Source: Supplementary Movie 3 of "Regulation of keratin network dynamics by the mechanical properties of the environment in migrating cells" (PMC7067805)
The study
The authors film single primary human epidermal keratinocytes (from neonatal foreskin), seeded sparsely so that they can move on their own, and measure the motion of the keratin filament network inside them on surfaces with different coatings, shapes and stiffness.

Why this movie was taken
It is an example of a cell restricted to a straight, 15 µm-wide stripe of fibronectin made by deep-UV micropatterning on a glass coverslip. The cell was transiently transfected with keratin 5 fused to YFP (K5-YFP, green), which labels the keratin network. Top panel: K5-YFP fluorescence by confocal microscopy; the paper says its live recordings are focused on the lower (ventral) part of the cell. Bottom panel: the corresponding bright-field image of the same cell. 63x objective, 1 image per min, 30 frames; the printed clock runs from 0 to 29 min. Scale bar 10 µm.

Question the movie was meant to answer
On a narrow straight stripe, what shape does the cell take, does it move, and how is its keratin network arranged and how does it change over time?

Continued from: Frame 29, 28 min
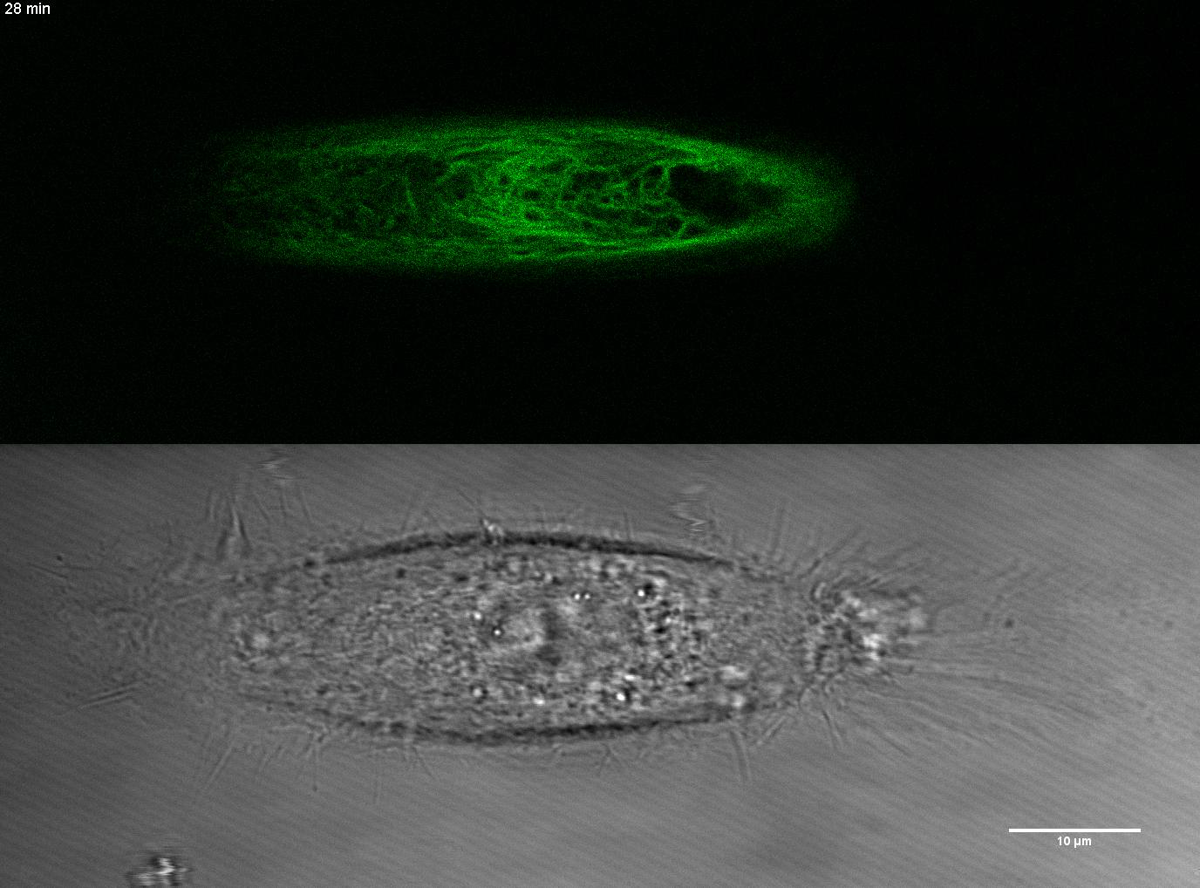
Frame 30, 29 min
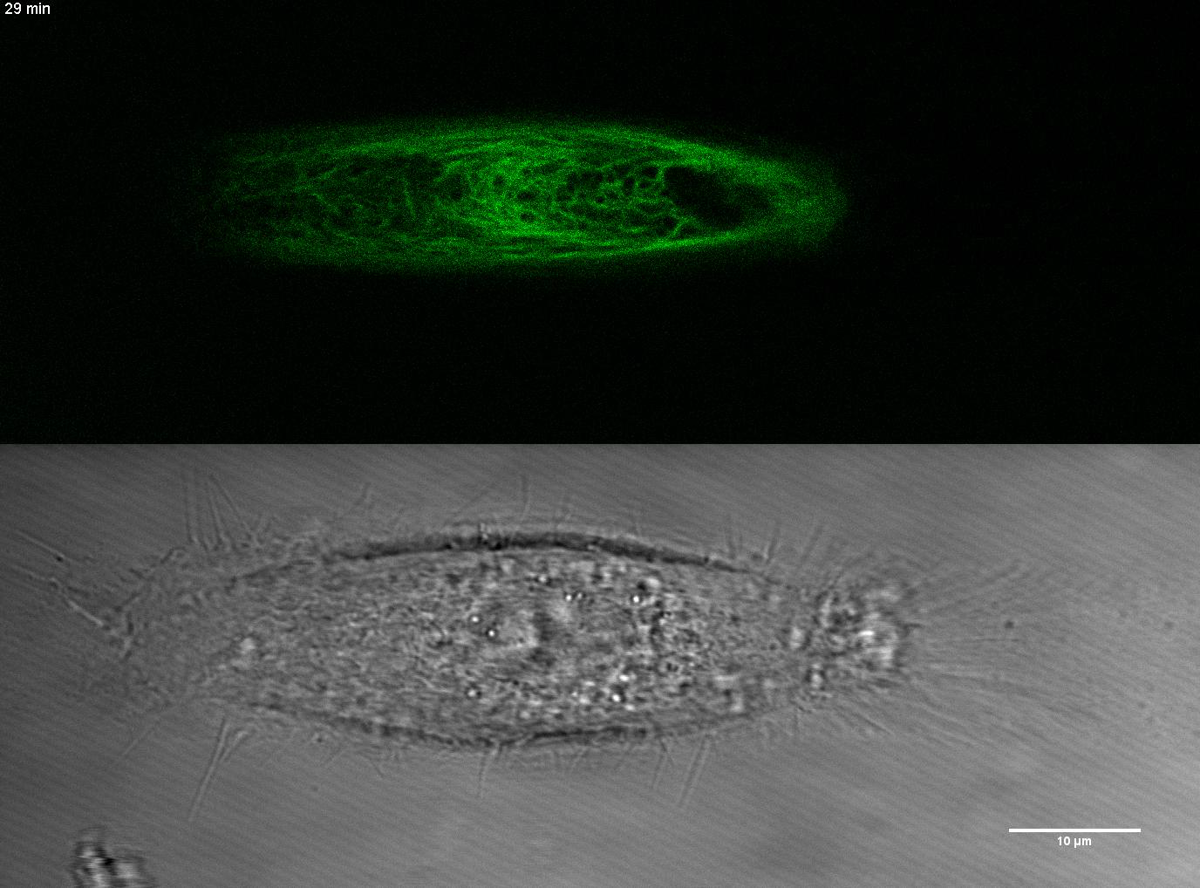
The keratinocyte ends the movie still crawling along its stripe: in this last minute its nucleus advances about 0.5 µm, matching the recent slow pace. The lamella sends long, thin processes several micrometres ahead, probably filopodia, so protrusive activity persists although the cell body is slower than at the start.

The pocket's front rim, the fork and the transverse strand all remain recognisable after small forward shifts. The rear cap stays broad and diffuse as it advances about 0.4 µm, so its blurring was not a single-frame flicker, though a lasting focus change remains possible.

Over 29 min, the nucleus has travelled about 17 µm along one axis in a persistent spindle. Keratin at the rear and beneath the nucleus has gone with it, but keratin toward the lamella has stayed almost fixed to the coverslip, so in the cell's own frame it has moved inward. The visible front of the network nevertheless advanced slightly more than the nucleus. The simplest reading is that filaments keep being added at the front, wait there, and are gathered into the moving network as the body arrives, while lengthwise flank bundles endure and the mesh and pocket remodel within minutes.

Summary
This keratinocyte is adhesively confined to one axis and migrates as a polarised spindle. A thin, ruffling lamella leads and a narrowing tail leaves probable retraction fibres. Protrusion and tail retraction are probably powered by actin and myosin, which are unlabelled. Relative to the coverslip, the nucleus advances about 17 µm in 29 min, slowing from about 0.7 µm/min (0–12 min) to 0.4–0.5 µm/min (16–29 min), although the lamella keeps folding and spreading.

K5-YFP shows a connected keratin scaffold with two kinds of motion. Keratin behind and beneath the nucleus travels with the cell. Ahead of the nucleus its forward speed falls steadily, to almost zero about 18–21 µm ahead of the nucleolus, so front filaments stay put on the coverslip while the cell body reaches them. Yet the visible front of the network advances slightly more than the nucleus, and the labelled network lengthens by about 5 µm. Lengthwise flank bundles persist, while the mesh between them changes within minutes: rounded gaps open toward the lamella from about 8 min, are clearest at 14–16 min and give way to a finer mesh by 24 min. A keratin-free pocket behind the nucleus shortens by 4 min, opens into a V of bundles at 8–12 min and lengthens around 15 min while travelling with the cell. From 27 min the sharp rear point becomes a diffuse cap, through tail rounding or a focus change.

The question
The movie clearly answers shape and movement. The cell is a spindle about as wide as its stripe and moves persistently lamella-first; displacement is unmistakable between 0, 8, 16, 24 and 29 min.

It also shows the arrangement clearly within the ventral focal plane: lengthwise flank bundles converge toward the rear, enclosing a central mesh and pocket, with fainter keratin toward the lamella.

Change over time is answered for movement: keratin flows inward relative to the cell at the front and is carried at the rear. Assembly and disassembly are inferred, not seen directly, because focus can also make filaments appear or fade. In the companion recording on uniform fibronectin, a crescent-shaped cell carries thick bundles across its rear, while its front filaments also look nearly stationary. The stripe may therefore change the arrangement more than the flow, but this compares single cells.

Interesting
First, filaments near the front appear ahead of older ones, slip rearward at up to about 0.2 µm/min, stand still, then move forward as the nucleus nears (for example, arcs that appear at 11 min and turn forward after 23 min). The motion is fairly certain. They may be anchored: in migrating HaCaT keratinocytes, keratin forms at new hemidesmosomes near the leading edge and stays attached (PMC7924876). Labelled integrin β4, paxillin and actin would test which structure holds them.

Second, keratin is redistributed forward. The share of K5-YFP lying more than 13 µm ahead of the nucleolus doubles from about 6% to 12.5%, while signal around the nucleus falls by nearly a fifth and the total changes by only about 3%. The uncovered lamella ahead of it also narrows from about 13 µm, to somewhere between 6 and 11 µm depending on how the ruffling edge is drawn. The redistribution within this plane is fairly certain; whether it reflects assembly, subunit recycling or tilt is not. Photobleaching of front filaments and z-stacks would separate these.

Third, the pocket stays centred about 14–15 µm behind the nucleolus throughout, despite changing shape. Bright-field shows granular cytoplasm there by 8 min and no clear rim, which argues against a large vacuole, although bright-field sums over depth. Its persistence is certain, its cause unknown. Membrane, actin and organelle labels in three dimensions, or electron microscopy, could identify it.

